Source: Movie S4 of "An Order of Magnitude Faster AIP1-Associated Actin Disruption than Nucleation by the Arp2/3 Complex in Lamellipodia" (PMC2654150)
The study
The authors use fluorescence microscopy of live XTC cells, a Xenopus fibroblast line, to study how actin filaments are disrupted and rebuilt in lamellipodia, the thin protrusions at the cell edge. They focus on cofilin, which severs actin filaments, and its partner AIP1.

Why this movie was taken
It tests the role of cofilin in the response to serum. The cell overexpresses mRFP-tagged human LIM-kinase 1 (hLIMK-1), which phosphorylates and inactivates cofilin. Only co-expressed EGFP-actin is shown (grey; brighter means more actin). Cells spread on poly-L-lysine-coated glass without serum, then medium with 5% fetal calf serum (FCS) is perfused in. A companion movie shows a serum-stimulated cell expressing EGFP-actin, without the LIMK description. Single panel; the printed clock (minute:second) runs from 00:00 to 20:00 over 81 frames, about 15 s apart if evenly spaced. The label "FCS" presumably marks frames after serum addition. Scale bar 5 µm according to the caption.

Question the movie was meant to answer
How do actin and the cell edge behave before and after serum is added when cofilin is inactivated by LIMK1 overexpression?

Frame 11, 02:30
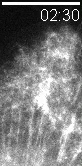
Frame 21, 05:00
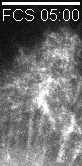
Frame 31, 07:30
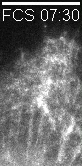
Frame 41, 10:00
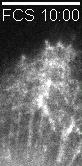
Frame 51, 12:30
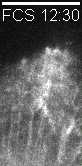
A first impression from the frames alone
A frozen network starts creeping inward about two minutes after serum, without the edge restarting. Seen: lobes, transverse band and deep mass hold their positions before serum. From about 05:00 the lobe front and band start moving inward, and no continuous actin-rich rim follows. Known: serum lipids can raise Rho and myosin tension, and LIMK inactivates cofilin. Inference: serum may still switch on an inward pull in a network that is not being cleared or replaced, which would separate contraction from actin renewal. The lag and smooth onset fit signalling better than an immediate flow artefact, but perfusion and spontaneous retraction remain possible in a single cell.

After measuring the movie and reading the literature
Serum makes a LIM-kinase cell contract, as published
In one filmed cell overexpressing LIM-kinase, the almost still actin network begins shrinking inward about two minutes after serum is added and makes no new protrusion, which the authors already show and attribute to actin-myosin contraction.

Several needed tests were never filmed: mock perfusion, myosin inhibition, inactive LIM-kinase, and a second LIMK1 cell. Cause and motor therefore remain inferred, and everything below describes one cell.

The observation itself is right. Before serum the actin lobe, band and deep mass scarcely move, although not perfectly still: the lobe creeps 0.16 px/min against 0.10 for the stress fibres. The FCS label appears at 03:00, with a focus and brightness disturbance that settles by about frame 16. The main inward movement of the outer zones begins at 4.85-5.15 min, and at 4.90-5.35 min when the edge is fitted over different windows. After frame 17 the lobe edge never steps forward: 0 of 62 three-frame steps.

The movement is mainly compression. By 19 min the lobe has moved 26 px, the band 18, the deep mass about 5, and stress fibres less than 1, which drift cannot do. A segment followed with the material shortens from 29 to 13 px while its density rises from 1.08 to 1.89. Their product falls 22%, so some actin signal is lost and the network is not wholly uncleared. The edge never becomes a bright rim relative to the network behind it.

The likeliest explanation is serum-triggered actomyosin contraction without restarted edge assembly. The lag is compatible with signalling: serum brings myosin light chain phosphorylation to a peak at two minutes in smooth muscle cells. Flow effects, coincident retraction and weaker adhesion remain open.

The other serum movie does not repeat this cleanly. In S3, without LIMK1, the edge collapses and then regrows, but collapse starts before the FCS label in two of three strips. It cannot show that serum triggers retraction, nor supply a normal lag; it does show that edge collapse is not unique to LIMK1 cells.

The source paper already reports the finding. Its text describes contractile movement toward the cell centre after serum, suggesting intact signalling for actomyosin contraction, with almost no edge assembly. Figure 7B shows the movement as a time strip, and its legend gives the density rise without a gain in total actin. The wider idea is also known: blocking turnover in growth cones causes edge retraction, which blebbistatin prevents. Only the numerical lag and displacement profile are added here.

A caution for reuse: the movie's 5 um bar and Figure 7B's bar disagree about threefold by feature matching by eye. The finding is real, ordinary and already explained by its authors.

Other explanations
(1) Stage drift or focus: about 0.02 as main cause; fibres barely move while the lobe moves 26 px, and focus settles by about frame 16. (2) Response to flow or medium change rather than serum factors: about 0.13; the lag argues against a direct push, but there is no mock, and the early S3 collapse keeps it alive. (3) Spontaneous or light-induced retraction coinciding with perfusion: about 0.10; only 3 min of baseline; the sharp kink and several corners moving argue against it. (4) Unchanged tension with weaker adhesion or less edge assembly: about 0.05 alone; the near-still baseline requires that something changed, but kinematics cannot tell more pull from less hold. (5) Contraction specific to LIMK1: not supported, and not testable with one cell per condition.

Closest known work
Nearest: PMC2654150 (opened): same cell, movie, observation and contraction interpretation; left over are only the numerical lag, the displacement gradient and the segment packing measurement. PMC3281045 (opened, passages): jasplakinolide block of actin turnover in Aplysia growth cones causes leading-edge retraction, prevented by blebbistatin and attributed to reduced edge assembly plus continued myosin II compression; same separation of contraction from renewal, different cell, drug, and no serum. PMC6910671 (opened, passages): serum-induced myosin light chain phosphorylation peaking at 2 min; no lamellipodia or LIMK1. PMC5705165 (abstract only): model of contraction giving graded centripetal flow and boundary retraction.

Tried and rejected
Whole-field drift (rejected). My earlier statement that S3 retracts within 0.5-1 min after serum: withdrawn, since 2 of 3 strips turn before the label. My earlier density rise of 1.01 to 1.46 used a window that slid over brighter inner material; replaced by a segment followed with the material, which also reveals a 22% loss. Inside-to-outside onset order: not claimed, because deep movement is slow and beside the focus disturbance. Fixed-template lobe and band tracks after frames 40-46 lost lock, so stepwise tracks were used. Far-left edge traces were too noisy. Micrometre speed comparisons were dropped because the bars disagree.

